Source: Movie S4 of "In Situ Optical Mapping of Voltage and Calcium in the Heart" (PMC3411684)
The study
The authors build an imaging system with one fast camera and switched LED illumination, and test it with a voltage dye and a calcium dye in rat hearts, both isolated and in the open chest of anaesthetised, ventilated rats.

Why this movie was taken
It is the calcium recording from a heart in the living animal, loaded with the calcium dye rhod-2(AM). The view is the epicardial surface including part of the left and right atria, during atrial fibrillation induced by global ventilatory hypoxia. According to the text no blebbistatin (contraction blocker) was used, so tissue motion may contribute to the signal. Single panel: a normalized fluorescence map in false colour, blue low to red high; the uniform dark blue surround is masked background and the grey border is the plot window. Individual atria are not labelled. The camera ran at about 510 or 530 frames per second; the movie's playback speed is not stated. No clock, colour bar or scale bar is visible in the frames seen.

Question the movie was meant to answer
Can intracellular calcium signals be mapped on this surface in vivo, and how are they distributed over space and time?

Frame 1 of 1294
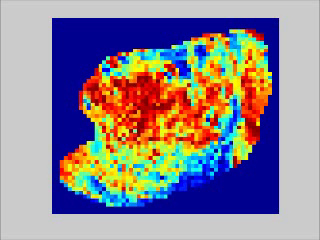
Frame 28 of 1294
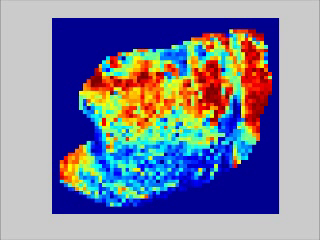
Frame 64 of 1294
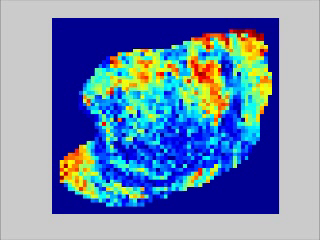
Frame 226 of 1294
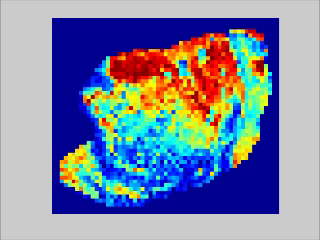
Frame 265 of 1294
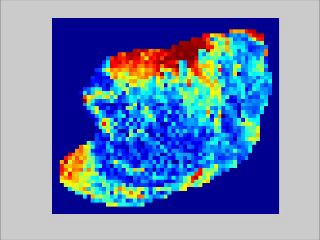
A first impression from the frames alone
The lower boundary may pass from Wenckebach-like delay into stable 2:1 block. Seen: this end is high early in wave 1 (frame 1). In wave 2 it is silent at frames 111-148 but reaches intermediate-to-high late (frames 222-226). In wave 3 it is still low at 370 and only weakly raised at 407. In wave 4 it stays low throughout (518-637). It then rises early and strongly in wave 5 (702-739), stays low in wave 6 (924-1021), and is early and strong again in wave 7 (1109-1146). The notes treated it as simply on or off; the late wave-2 response and weak wave-3 response do not fit that. Inference: growing delay, then a dropped beat, then 2:1 conduction, as expected of poorly coupled tissue whose recovery is being outpaced. The late wave-2 activation would leave it refractory for wave 3. Only one such sequence is seen, the onset of wave 1 is missing, and late entry from above could mimic delay.

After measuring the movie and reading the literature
Atrial edge patch answers late, then every other
In one living rat heart with a fast, nearly repeating atrial rhythm, one small patch of atrial edge answered two calcium waves late and weakly, missed the next, and then answered one wave in two for the rest of the clip, although the rest of the visible surface repeated almost unchanged.

What cannot be tested comes first. There is no voltage, no pacing and one heart, so electrical block is inferred from calcium alone. And the test that Wenckebach conduction needs, a delay that keeps growing, came out against it.

The view shows atrial tissue in a living, hypoxic rat, crossed by seven calcium waves. The paper calls the rhythm disorganized fibrillation, but in this clip the field nearly repeats every two waves, with the best match at 387 movie frames. Against that background one small patch, the lower end of the far-edge muscle, behaves differently early on.

Measured from the adjacent inner margin, the lower end reaches half-rise 92 frames later in wave 2 and 76 later in wave 3, fails in wave 4, responds at 27 in wave 5, fails in 6 and responds at 28 in wave 7. Wave 1 lacks its start, but its falling phase suggests it was on time. Waves 2 and 4 should match: they differ strongly in 42 of 49 patch cells but only 44 of 1793 others. Waves 3 and 5 differ in 45 of 49 against 37 of 1793. Waves 4 and 6, and 5 and 7, match in the patch too (2 and 0 of 49). A search with no region drawn finds the same patch; the next clusters are 3 and 2 cells.

So a local change of state is well shown. The late responses are real in most cells (43 of 49 in wave 2, 39 of 46 in wave 3), and wave 3 is weaker than wave 2 in 43 of 49. But wave 3 is later than wave 2 in only 20 of 46. The delay jumps once and stays. The later one-in-two pattern rests on two missed and two conducted waves.

Movement is the obvious worry, as no contraction blocker was used. The neighbouring muscle is equally active in waves 2, 4 and 6 when the patch is not, and the extra signal has one sign in 48 of 49 cells with no dark partner beside it. Motion limited to the patch remains possible. The route is less certain: signal climbs from below in wave 2, but the trend is not significant in wave 3 (p 0.22), when the muscle above is also active. Alternating calcium release without electrical block also remains possible.

Figure 4D shows the late and weak responses, unmarked, and stops before the one-in-two phase. The nearest paper opened maps growing boundary delay, Wenckebach and 2:1 block at the rabbit AV node. What is left is a single, neat case of a known kind of behaviour.

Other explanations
1. Contraction or edge motion (about 0.12). For: no blocker; late humps peak at +108 to +147, overlapping the neighbouring muscle's peak (+120 to +123); a small late hump stays in the tip in wave 6 (0.11). Against: far-edge amplitude is equal in waves 2, 4, 6 (0.45, 0.44, 0.44) and 3, 5 (0.87, 0.88), but the patch is not; the wave 2 minus wave 4 residual has one sign in 48 of 49 patch cells, with no dark partner around it (ring mean never below -0.1). Motion confined to the patch cannot be excluded; the mask is processed, so true edge position cannot be tracked.
2. Late entry by another route, out of view or from the far-edge muscle (about 0.35, overlaps the main reading). For: wave 3 far-edge muscle is active at +79, and the wave 3 row trend is not significant. Against as sole cause: the wave 2 gradient, and the far-edge wave is equally large in wave 5.
3. Calcium-cycling alternans without electrical block (about 0.18). For: only calcium was imaged; other regions alternate in size. Against: alternans alone predicts large-small-large from wave 1 and not a 60-frame delay.
4. Display, smoothing or compression artefact (below 0.05). Against: waves 4/6 and 5/7 agree in the same cells (2 of 49 and 0 of 49 above 0.2).
5. Change in the driving wave (below 0.1). Margin intervals are 191-196 frames; cells nearest the boundary vary a little more, 187-200, so a small early/late shift there is not excluded.

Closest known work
Nearest opened: PMC10154624 (passages): rabbit optical mapping; rapid pacing gives a step delay at the atrium-AV node boundary that lengthens over beats (20-89 ms), then Wenckebach and 2:1 block. Same: delay at a boundary, dropped beat, 2:1. Differs: AV node, voltage, isolated and paced heart, growing delay. Left as new: only the setting (rat atrial edge, in vivo, calcium) and a delay that jumps once and does not grow.
Not opened, search openings only: PMC4357036, changing action-potential alternans in ischaemic rabbit ventricle; PMC6393571, flutter with alternating Wenckebach periods across the AV node, ECG; PMC9917890, regional calcium differences in sheep left atrium.
Established knowledge, not tested here: rate-dependent intra-atrial block during fibrillation is textbook. Nine searches returned no matching rat atrial sequence, but the search covers open titles and abstracts only.

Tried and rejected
- Peak timing on a fixed 193-frame grid caught tails of earlier waves in silent waves; replaced by windows tied to each margin half-rise.
- First per-cell wave 3 timing in the upper rows was contaminated by the earlier wave's tail (median 69); requiring a trough first gives 95-105.
- The upper part could not be aligned between waves 1 and 3 (residual 0.186), as expected if wave 3 is abnormal.
- The region was drawn after seeing the maps, so an unguided cluster search was added; it found the same patch.
- Waves 5 v 7 and 1 v 5 were compared over shorter windows (27 and 25 samples). With 27 samples, waves 3 v 5 still differ: 0.51 in the patch, 0.07 elsewhere.
- Absolute time: about 64 kept frames per cycle at 510-530 per second would give about 8 Hz, matching the paper, if one camera frame spans three movie frames; the extra delay would be about 35 ms. Inference only.
- Amplitudes depend on normalization and are compared only within a region.

